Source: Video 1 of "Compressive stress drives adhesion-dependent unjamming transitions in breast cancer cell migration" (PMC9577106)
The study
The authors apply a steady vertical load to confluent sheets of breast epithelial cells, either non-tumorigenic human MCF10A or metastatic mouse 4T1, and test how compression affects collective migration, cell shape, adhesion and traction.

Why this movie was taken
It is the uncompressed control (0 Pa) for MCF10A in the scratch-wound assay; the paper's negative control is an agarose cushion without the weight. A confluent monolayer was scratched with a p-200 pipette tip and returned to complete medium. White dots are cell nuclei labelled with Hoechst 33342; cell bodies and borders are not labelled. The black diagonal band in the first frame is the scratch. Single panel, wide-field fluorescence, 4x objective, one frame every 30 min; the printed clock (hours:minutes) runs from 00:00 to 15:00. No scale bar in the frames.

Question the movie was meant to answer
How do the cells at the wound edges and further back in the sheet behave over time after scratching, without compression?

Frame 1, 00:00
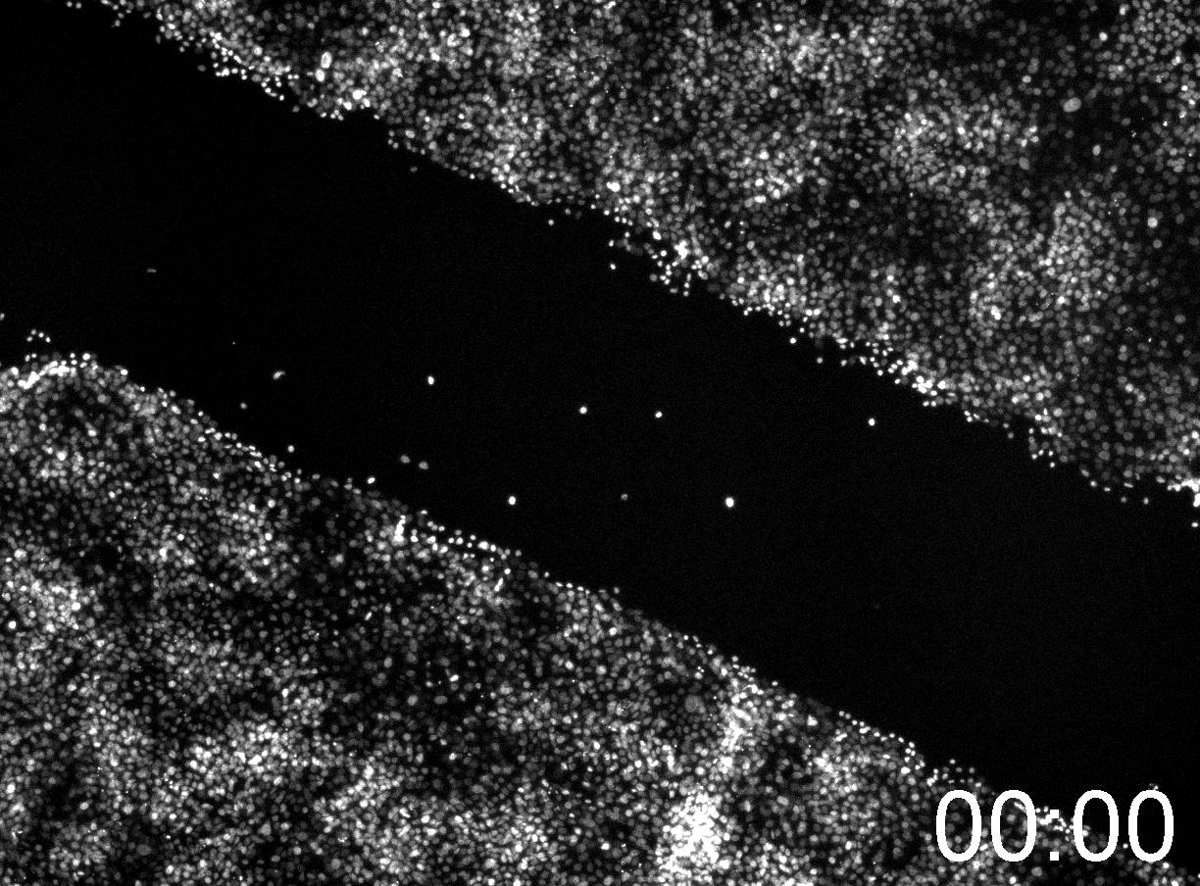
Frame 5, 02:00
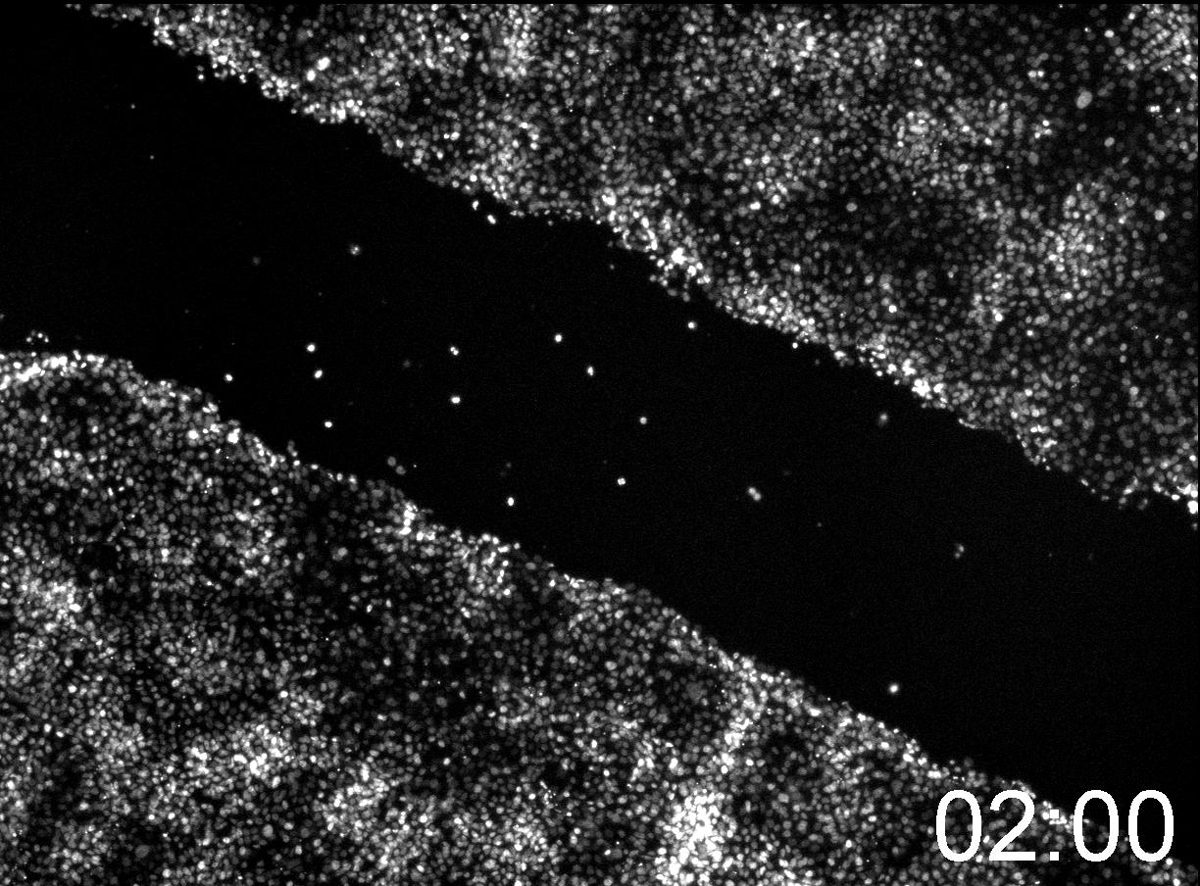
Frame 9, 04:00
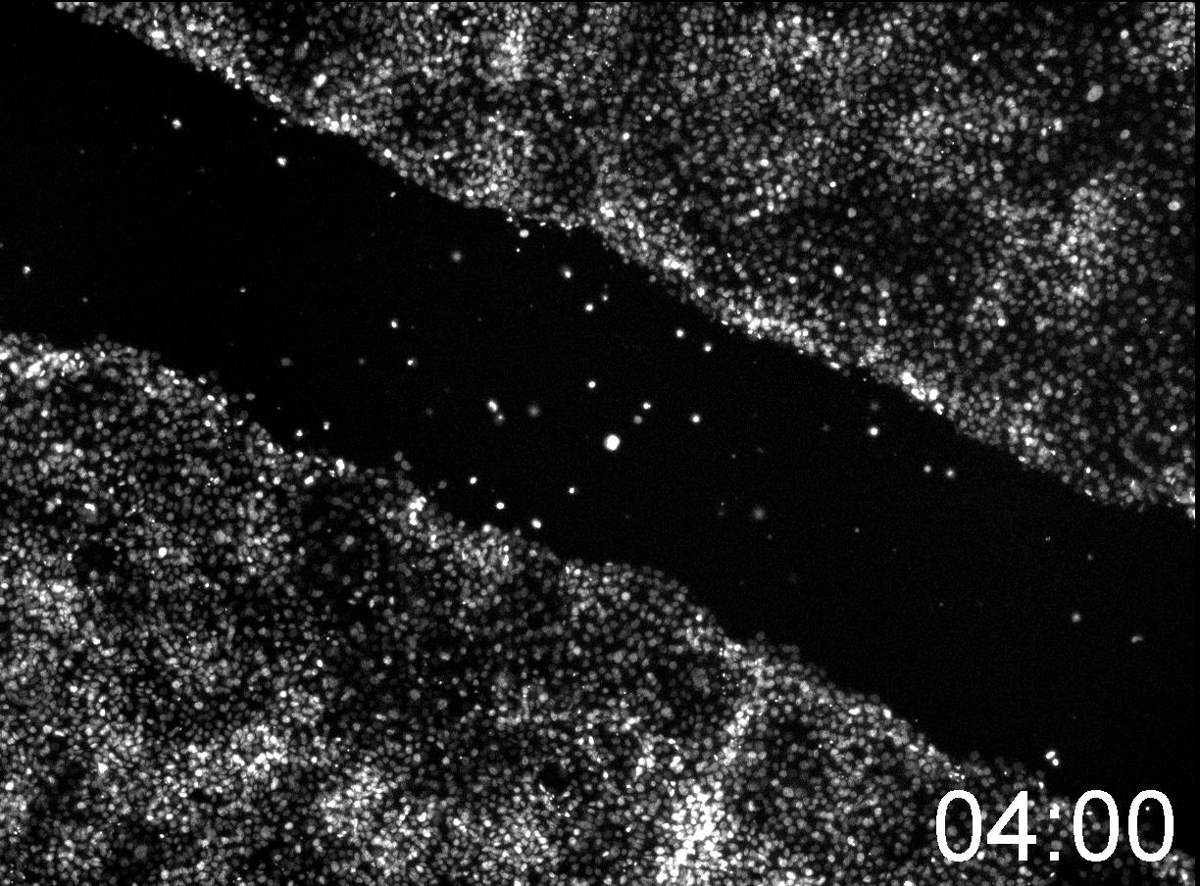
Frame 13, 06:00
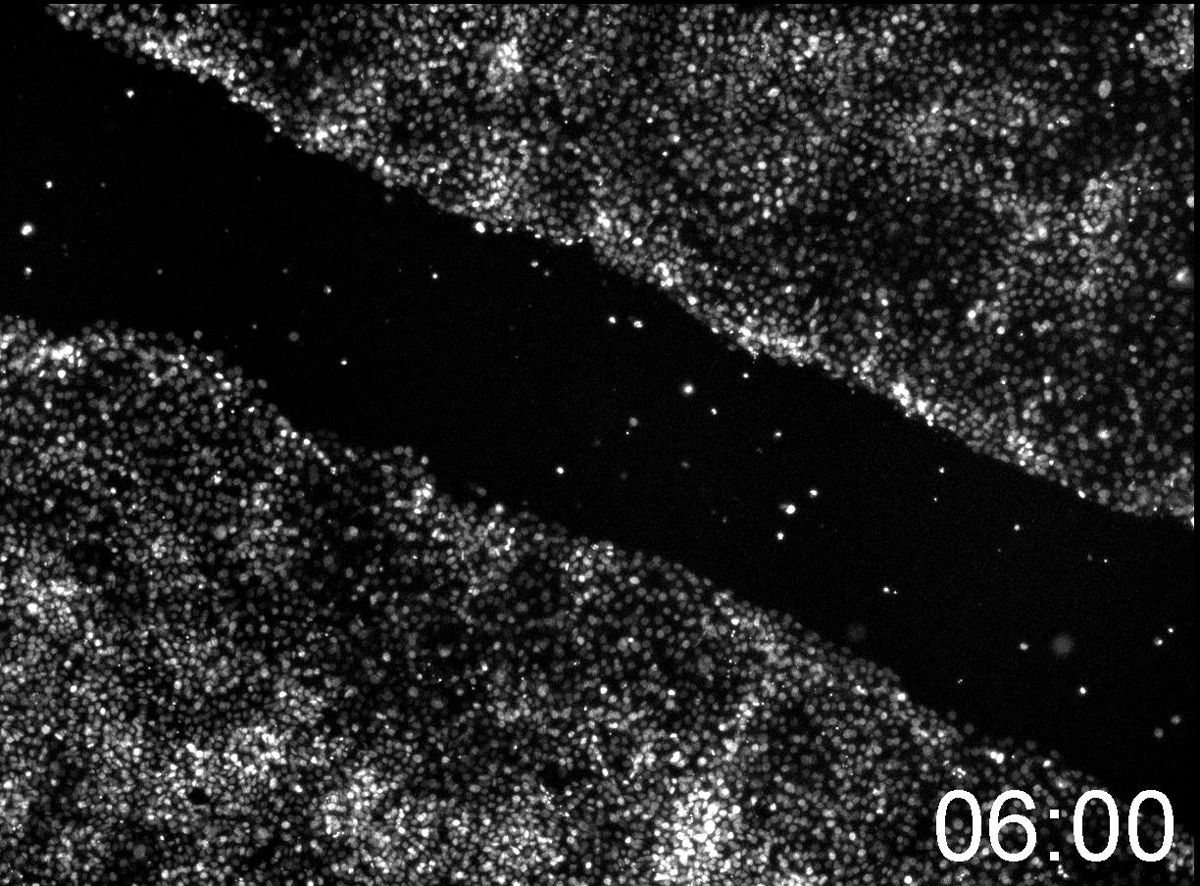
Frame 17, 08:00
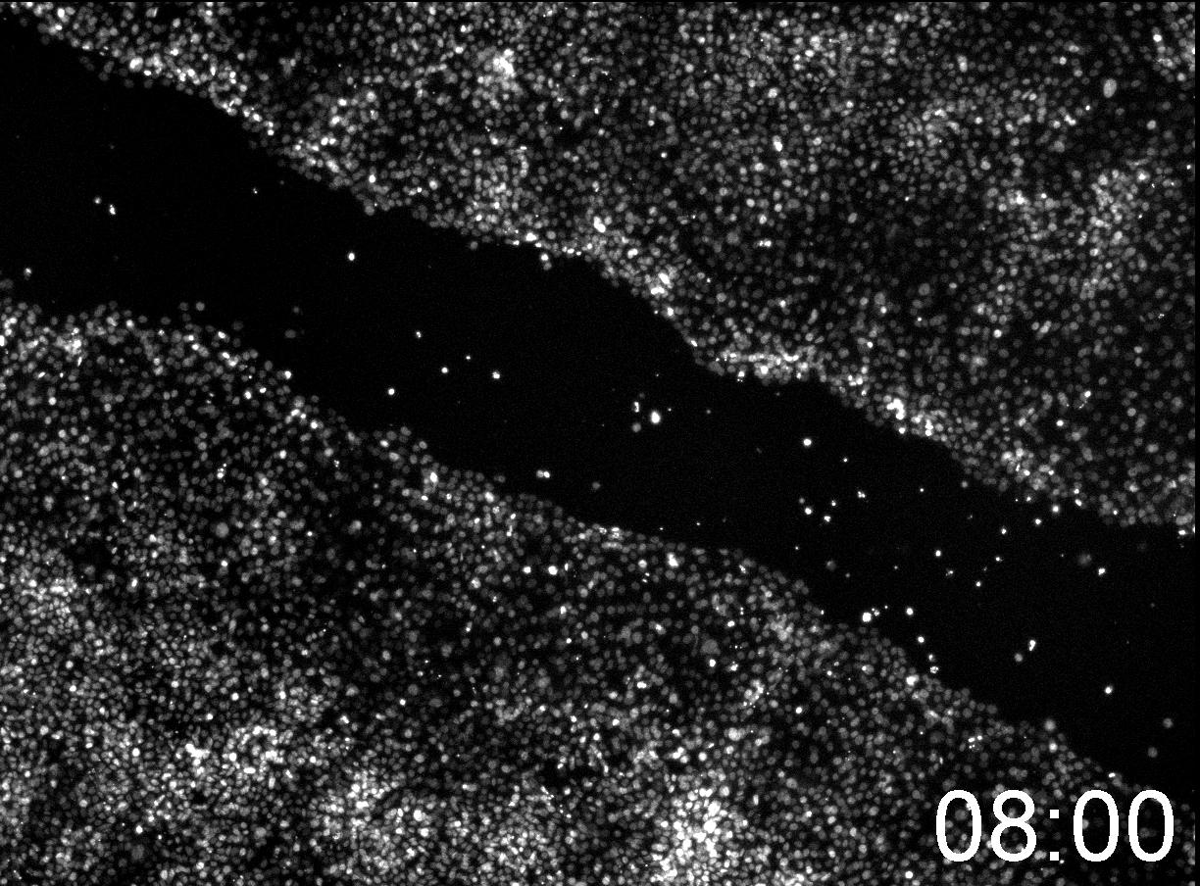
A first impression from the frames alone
The edge speeds up four- to fivefold while follower rows keep an almost steady pace. By the earlier measurements, the margins go from about one nuclear width per two hours to nearly five by 12:00, while rows five to eight back stay at one to two. Nuclei at the front become sparser, so strain concentrates in a narrow front zone. A simple pull shared through junctions predicts that followers also speed up. Inference: the front rows soften or yield (junction remodelling, cell spreading), or each row adds its own spreading, so speed builds up toward the edge. Late warming or medium recovery should have sped up all rows, so it fits less well. Early obstruction by damaged fringe cells could exaggerate the rise.

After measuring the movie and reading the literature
Wound edge speeds up; followers mostly keep pace
In one uncompressed breast-cell wound both edges sped up two- to four-fold over 12 hours while the typical nucleus starting five to nine rows back held its speed (120 of 208 tracked nuclei stayed within 1.5-fold), yet cells at that same depth behind the moving edge did speed up, and the paper's own velocity map already plots the edge pattern.

What cannot be tested comes first: the cause. These movies show nuclei only, with no junctions, forces, division marker or damage-free wound. This is one field with two margins.

The edge does accelerate, in 20 of 20 segments. Between 0-2 h and 10-12 h the upper margin goes from 2.0 to 8.7 px per frame (x4.3), the lower from 2.6 to 6.0 (x2.3). The claimed four- to fivefold fits the upper margin only.

Whether followers are steady depends on what is followed. Nuclei starting 60-110 px (about five to nine rows) back have flat median speeds, ratios 0.93-1.14. Track by track this is looser: 120 of 208 stayed within 1.5-fold, while 58 sped up (40 on the lower side) and 30 slowed. At a fixed depth behind the moving edge, the same zone speeds up 1.7-1.8 times (upper, 7-8 of 10 segments) and 2.1-3.2 times (lower, 10 of 10), and deeper cells start from near rest. Tracked nuclei drop further behind the edge as the profile rises, so both hold. On the lower side, held at fixed depth, followers meet the reader's own refuting test; on the upper side they gain less than the edge.

The early baseline is special on the upper side: the edge is slower than cells 35-60 px behind it in 9 of 10 segments at 0-2 h, and in none by 8-10 h. The lower side shows no clear reversal. A fringe holding the edge back is plausible but only inferred: bright fringe nuclei were slower, not significantly (p=0.051, 0.063).

The strip ahead of a tracked line 72 px deep gains 62-103% in area and 35-66% in visible nuclei (22-42% with a lenient detector). Density falls 17-18% and nuclei look 15-18% larger. Spreading is real but partial; division or unstacking may supply the rest. Yielding is untested.

The steadiness does not repeat: in 4T1 control, tracked followers rise from about zero to 1.2 px/frame, then hold. Compressed MCF10A shows no edge acceleration, only creep toward a near-still edge (14 of 16 segments).

The source paper's Fig. 1B already plots near-edge speed rising above 30 um/h, a deeper band near 15, and slower first bins early, although its text says 'constant velocity'. Fig. 5G traction has no time course. A widening front gap is known in DA3 wounds (PMC3435317). Real, frame-dependent, essentially in print: scored low.

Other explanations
1. Front-row softening, junctional yielding or per-row spreading as the main cause (reader's reading; about 0.2). For: gain is confined to the front among tracked nuclei; front nuclei enlarge and thin out; upper fixed-depth followers gain less than the edge. Against: fixed-depth rows accelerate (all 10 lower segments); part of the lengthening is matched by more visible nuclei. Spreading as a component is supported; yielding is untested.
2. Fringe obstruction alone (about 0.1 as sole cause). For: upper edge slower than followers in 9 of 10 segments early. Against: acceleration continues after 6 h; lower side not clearly reversed; bright/dim test not significant.
3. Whole-sheet recovery (warming, or serum/EGF return after 4 h starvation; about 0.2 as a contributor). For: fixed-depth speed rises everywhere; 40 of 116 lower follower tracks sped up. Against: follower medians flat.
4. Tracking artefact (under 0.05). Correlation tracking, nucleus tracks and edge contours agree; synthetic warp recovered.
5. Approach of the opposite edges (0.1 as a contributor late). Against: acceleration already under way at 4-8 h with about 195-275 px of gap left.

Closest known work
Nearest: PMC9577106 (source, opened): plots the same velocity pattern, including edge speed-up and steady deeper band.
PMC3435317 (opened): DA3 scratch wounds; untreated front cells outrun deeper ones in a 'fan-like' widening gap and are larger; its model figure says 'constant acceleration' though its Fig. 4c says roughly constant velocity. Differs: cell line; clear edge acceleration here.
PMC4109844 (opened): backward waves of acceleration and stretching after HGF/SF. Same: gradient spreading inward, stretching. Differs: ligand-driven.
PMC3167843 (opened): mouse mammary sheets; damage-free clearing moves mainly the edge, with no extended acceleration phase; lysate or ROS slowed motion.
PMC5990758 (opened): MDCK velocity depends on local density.
PMC8064576 (opened): endothelial scratches are fast first, then slow: opposite course.
PMC6110746 (abstract opening only): followers influence leader emergence.
Left as new: only the per-nucleus steadiness (120 of 208 tracks, one field) and the early upper-edge reversal in tracked form.

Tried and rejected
First gap mask failed in Video3; replaced by a texture mask. Dim-only counts suggested constant strip density; counting all nuclei gave a 17-18% fall, so 'no thinning' was dropped. Overtaking of the tracked row: essentially not seen. 'Every follower nucleus is steady' dropped: 88 of 208 tracks changed by more than 1.5-fold. 'Bright fringe nuclei are slower' reduced to a trend, p=0.051 and 0.063. Steady followers as a general rule dropped: Video2 fails it. Edge values after 12.5 h not used, because part of the gap had closed.

